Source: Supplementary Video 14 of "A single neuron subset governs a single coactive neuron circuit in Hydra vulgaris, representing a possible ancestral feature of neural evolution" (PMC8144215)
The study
The authors make transgenic Hydra vulgaris (strain AEP) expressing the calcium indicator GCaMP6s in neurons that express the neuropeptide gene Hym-176A or one of its paralogs. They film the living animals to ask when the neurons in each subset are active and how this relates to movement.

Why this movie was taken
It examines activity within one subset under a drug. The animal is a Hym-176B::GCaMP polyp, in which the indicator is in Hym-176B-expressing neurons of the body column. It was soaked in 1% procaine hydrochloride, a voltage-gated sodium channel blocker. Single greyscale fluorescence view; a neuron looks brighter when its calcium rises. The animal was held between two glass slides with a 0.1 mm spacer under a fluorescence dissection microscope. Recording was at 30 ms per frame; the movie is stated to play at real-time speed. No clock, scale bar or labels are visible in the frames supplied, and head and foot are not marked.

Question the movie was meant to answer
When does each labelled neuron become active, and does the timing depend on its position along the body?

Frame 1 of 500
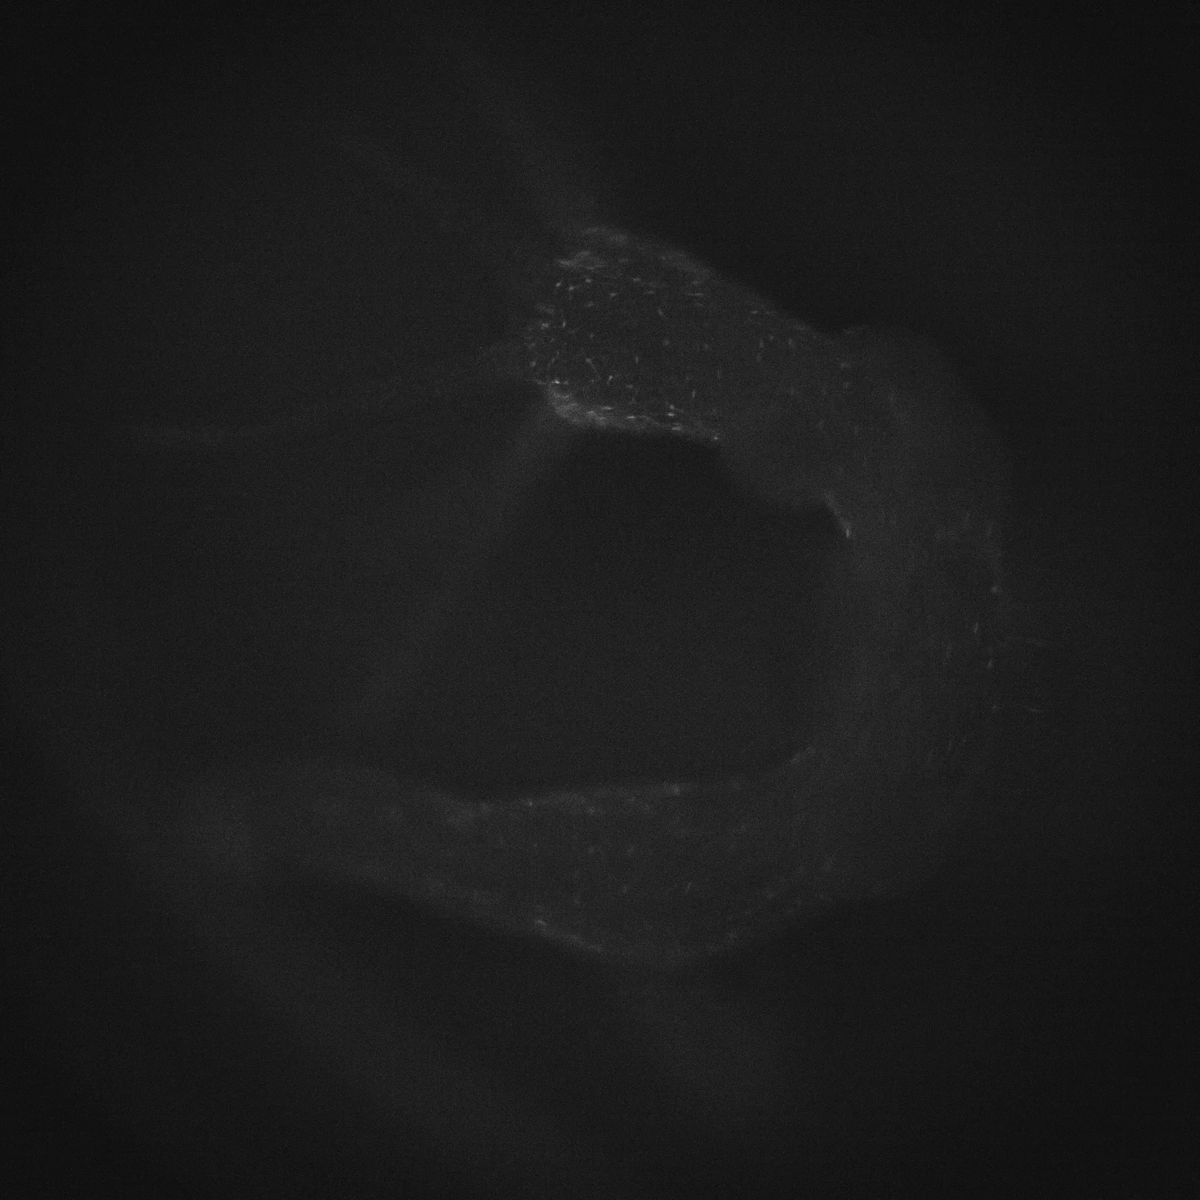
This is a living Hydra polyp, essentially a two-layered epithelial tube with a head and tentacles at one end and an adhesive foot at the other. A diffuse nerve net runs through both layers with no central brain, and the epithelial cells themselves carry muscle processes that shorten or narrow the body. In other Hydra calcium imaging, distinct neuron circuits fire together, and one ectodermal circuit fires with whole-body contraction. Here only Hym-176B neurons of the body column carry GCaMP6s, so each one should brighten as its calcium rises. Procaine should weaken sodium-dependent spikes and probably quiets movement, making it easier to tell whether neurons along the axis fire simultaneously or in sequence.

At this moment the subset looks mostly quiet. The polyp lies bent into a C, with labelled neurons showing as faint, scattered cell bodies, some with short neurites. They are denser and brighter at one end of the column, where faint processes that are probably tentacles radiate outward, so that end is likely the head. The bent middle and the opposite limb are dimmer. A single frame cannot separate higher resting calcium from stronger reporter expression, closer packing or better focus, so this gradient is not yet evidence of activity.

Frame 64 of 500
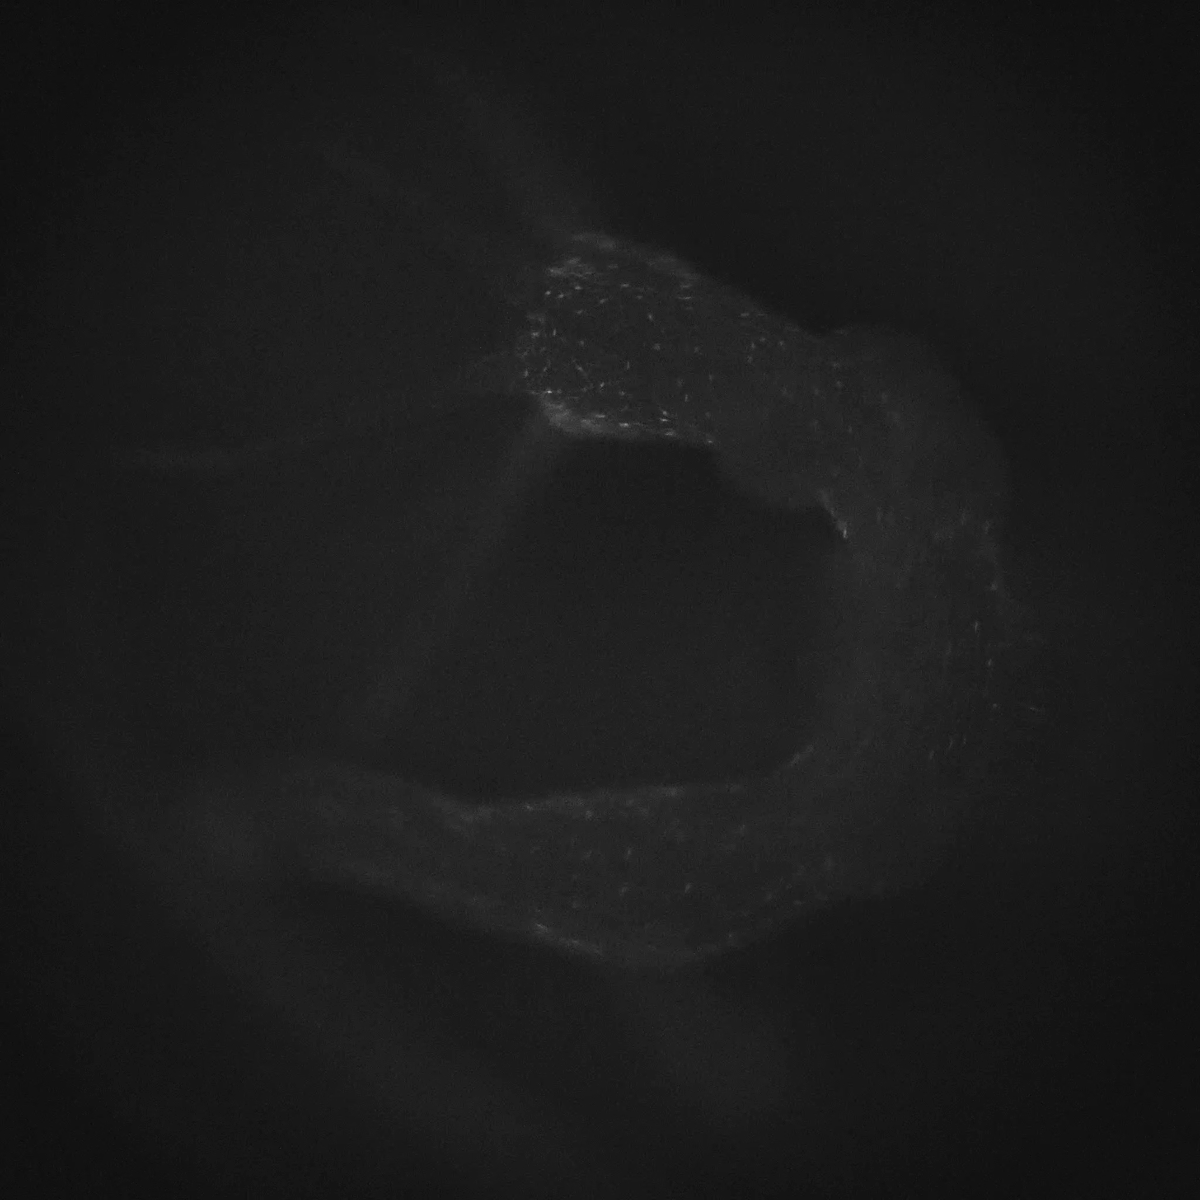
The Hym-176B neurons appear to fire one volley just as the recording opens, then recover. The head-end cell bodies brighten within the first 0.5 s, the bend and far limb brighten too, and then all of them fade together for the rest of these two seconds. The signal around the cells rises by about 10 to 17% in each region, while the empty field beside the animal shows no matching step and fade, so this is calcium in the animal rather than a lamp change. A fast rise followed by a slow fade over one to two seconds is the usual shape of a GCaMP6s transient. The head end seems to brighten before the far limb, but the first 0.4 s is too coarsely encoded to trust that order.

The neurons near the head remain brighter than the rest both before and after the volley. That standing difference therefore probably comes from expression, cell density or focus. The column keeps its bend and its length, and the head turns by only about one degree, so the volley drives no visible contraction. Procaine evidently does not silence this subset, though it may have weakened its output to muscle.

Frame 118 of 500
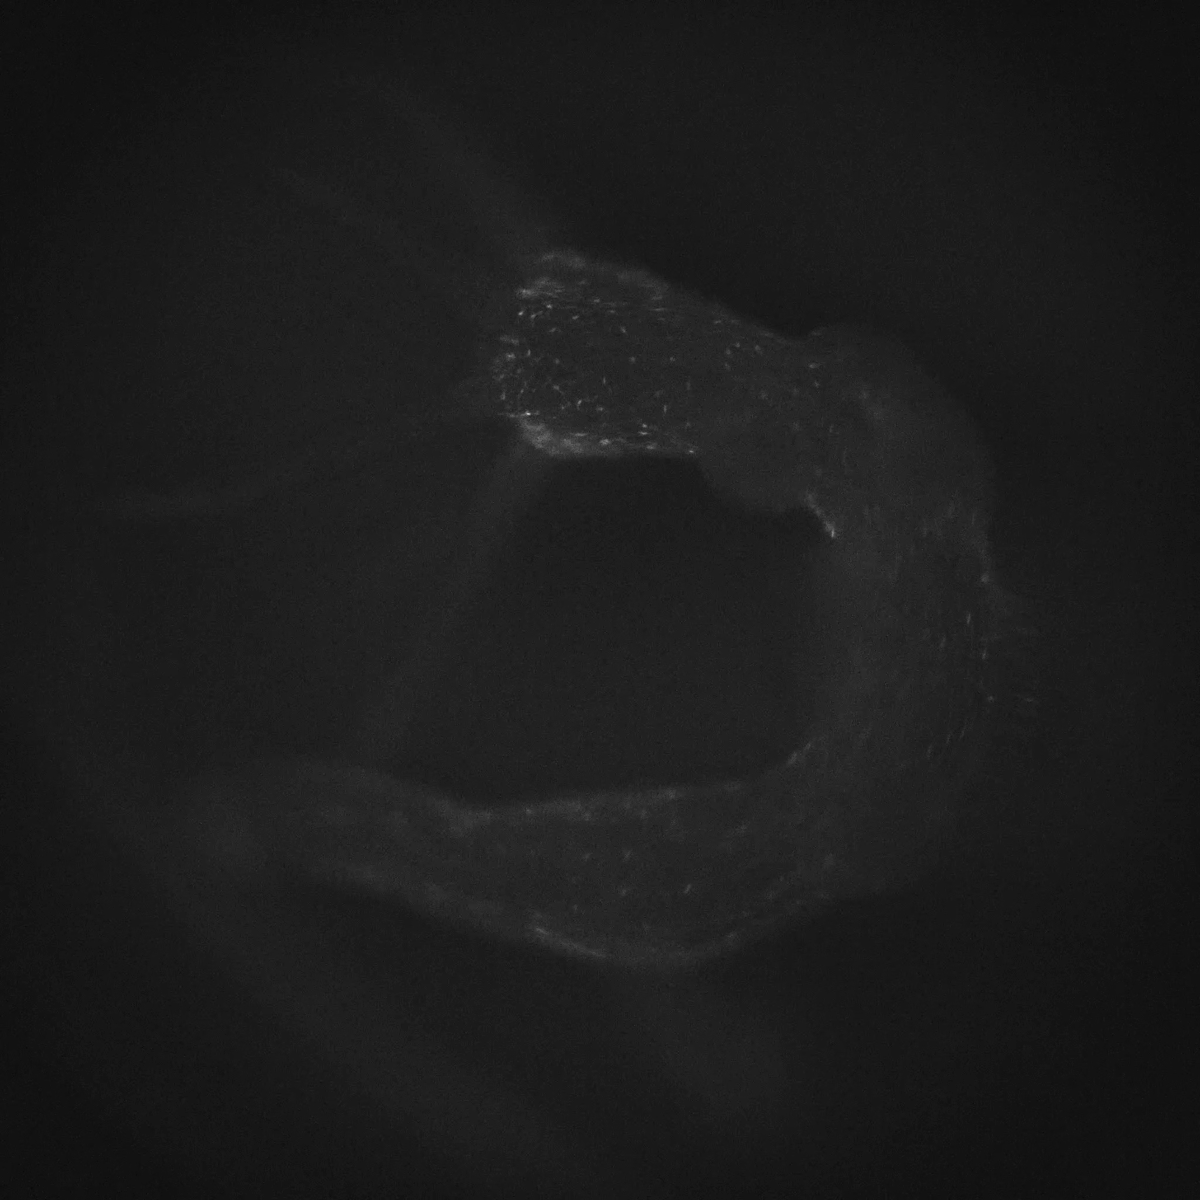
The Hym-176B neurons fire a volley along the whole column near the end of this interval. Their signal fades until about 3.0 s, then rises within about 0.15 s in each region by roughly 15 to 18% of the local level. The timing follows position. The head-end cells reach half their rise at about 3.1 s, the bend about 0.1 s later, and the end of the far limb at about 3.3 s. Activity therefore sweeps from head toward foot in roughly a quarter of a second, fast enough to look nearly simultaneous by eye. The empty field beside the animal stays constant, and a focus or lamp change would not step along a curved body in order, so this is a travelling calcium rise.

Such a sweep is what a nerve net conducting from cell to cell would produce, with the head end leading. The head-bearing limb meanwhile swings about four degrees toward the inside of the bend, carrying its neurons with it. That swing began before the volley, and the distances between neurons along the column hold through it, so the volley triggers no longitudinal contraction. The bending is more likely slow epithelial tone or passive drift.

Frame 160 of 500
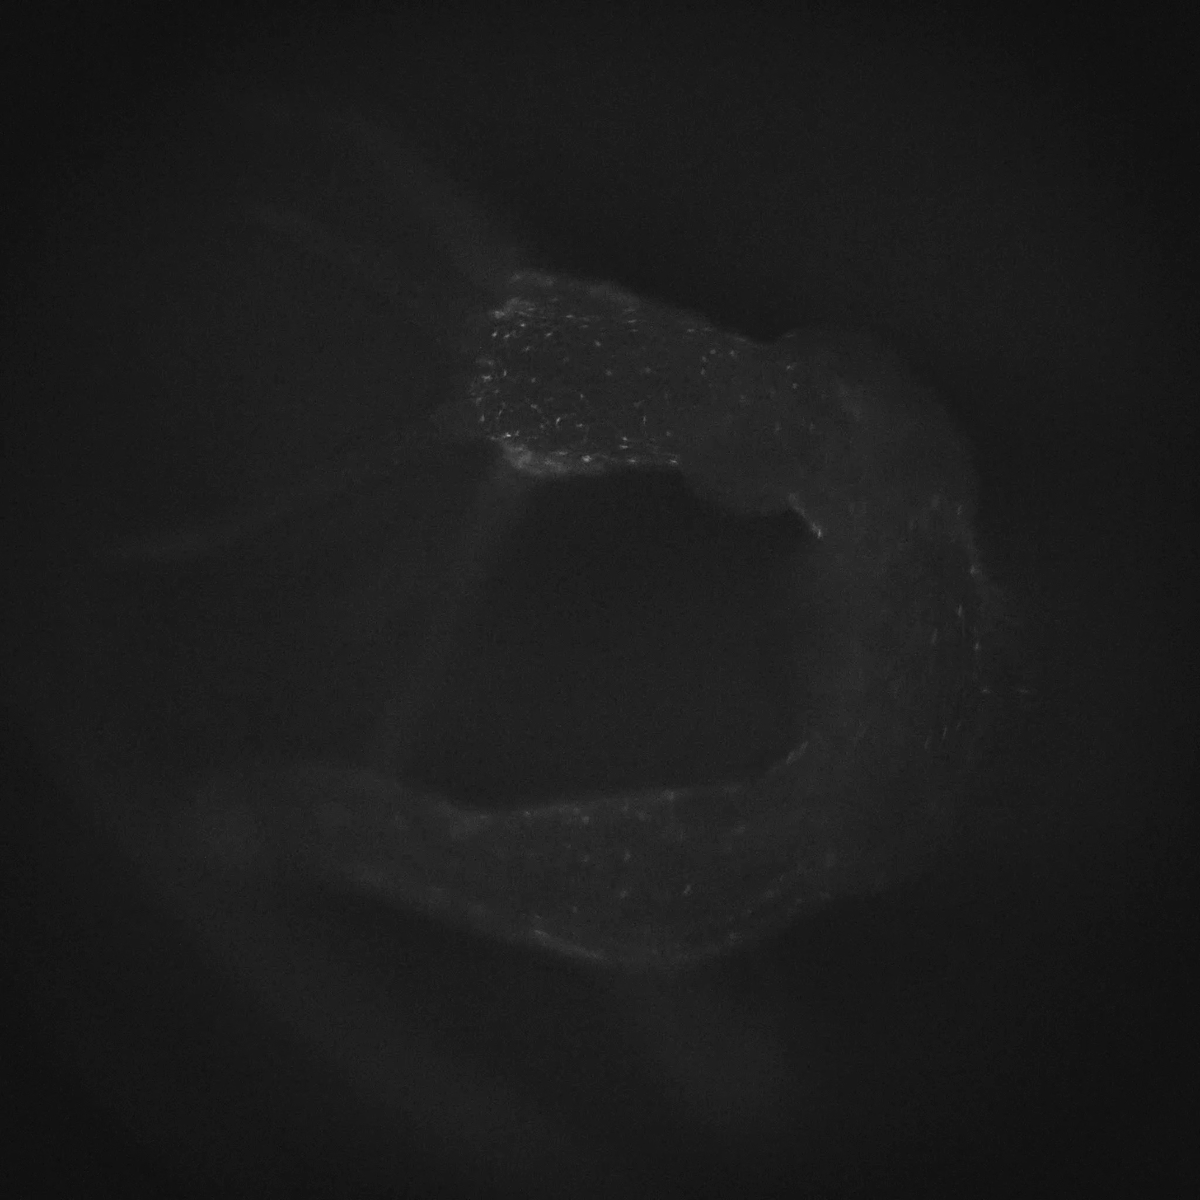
The Hym-176B neurons recover from the volley and do not fire again in this 1.3 s. Cell bodies at the head end, around the bend and in the far limb all fade together, losing about half of the rise within roughly 1.1 s. That fits calcium being cleared and GCaMP6s slowly releasing it. The fall is similar along the body, so axial position shows in when the cells start, not in how long each stays bright.

The column keeps bending slowly. The head swings about four degrees farther toward the inside of the C, the upper bend follows by less, and neurons in the far limb hold their places, so the pivot lies in the lower part of the bend. The spacing of neurons along the column stays the same, so no contraction follows the volley even after a second. The swing runs at the same slow pace through firing and recovery, which suggests epithelial tone or passive relaxation, though unlabelled neurons could contribute.

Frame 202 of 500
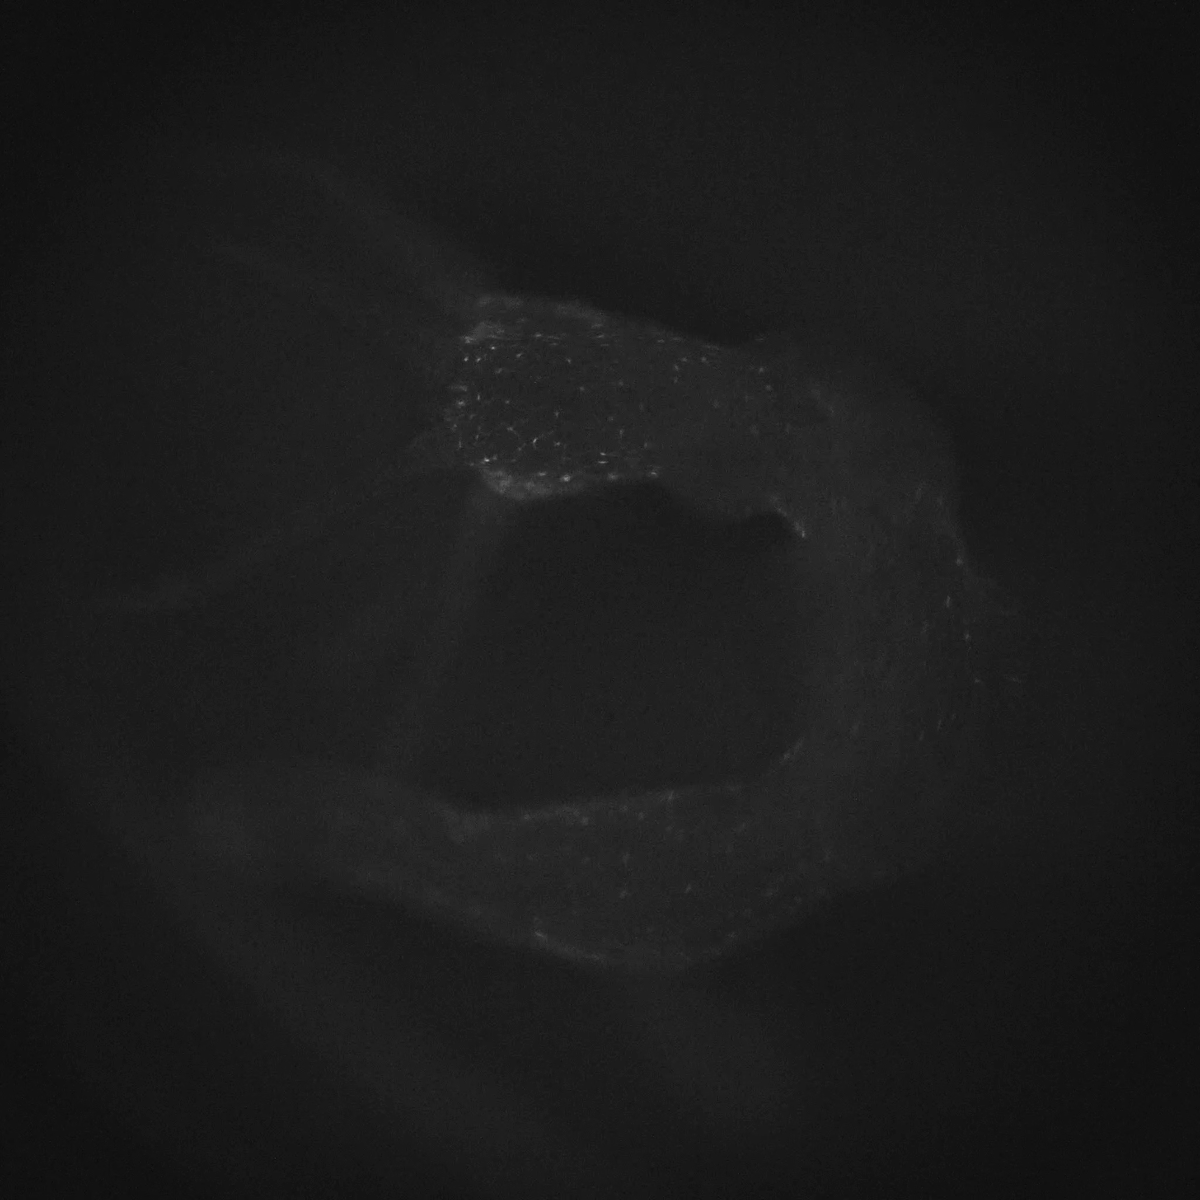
The Hym-176B neurons are between volleys for almost all of this 1.3 s. Their signal goes on fading slowly along the whole column, reaching its lowest level near 6.0 s, about three seconds after the previous rise began. In the last one or two frames the inner margin of the head end just starts to brighten again, while the bend and far limb are still at their low point. So a new rise probably begins at the head.

The column goes on bending smoothly through this pause. The head, its neurons and the tentacles move about four degrees farther toward the inside of the C, the upper bend follows by less, and the far limb remains fixed. Neurons keep their spacing along the column, so the tissue is being carried rather than shortened. The swing continues at the same pace whether the subset is firing or recovering, which argues that these neurons do not drive it. Slow epithelial tone or elastic relaxation is a better guess.

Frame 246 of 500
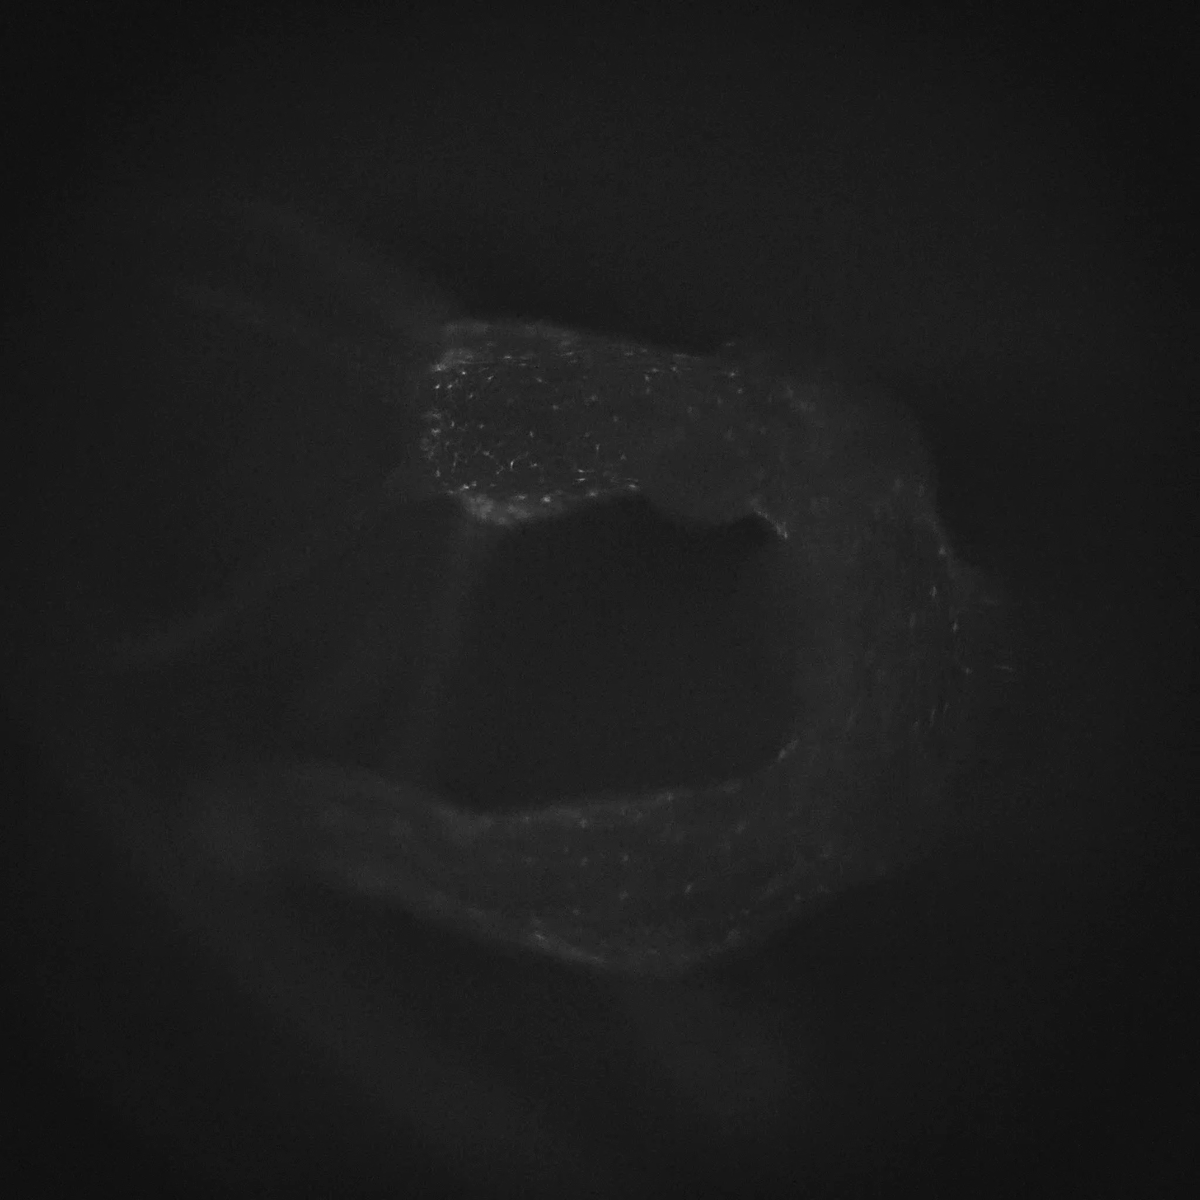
The Hym-176B neurons fire another full volley, and the head end again leads. Head-end cells reach half their rise at about 6.1 s, the bend at about 6.2 s and the end of the far limb at about 6.3 s. Each region brightens by roughly 14 to 18%. All have peaked by about 6.5 s and then fade together, losing about half the rise by 7.5 s. The previous volley crossed the body in the same order and took about the same quarter-second, so timing does depend on position, by a small amount. The two volleys are about 3.0 s apart, which suggests a pacemaker that procaine has not stopped.

The few bright cells at the inner fold stay lit throughout as the tissue moves, probably because the wall is crowded or seen edge-on there. The column keeps closing its C at its steady pace, the head moving about four degrees inward while the far limb stays anchored. Neurons keep their spacing along the column through the rise and after it, so the volley does not shorten the body.

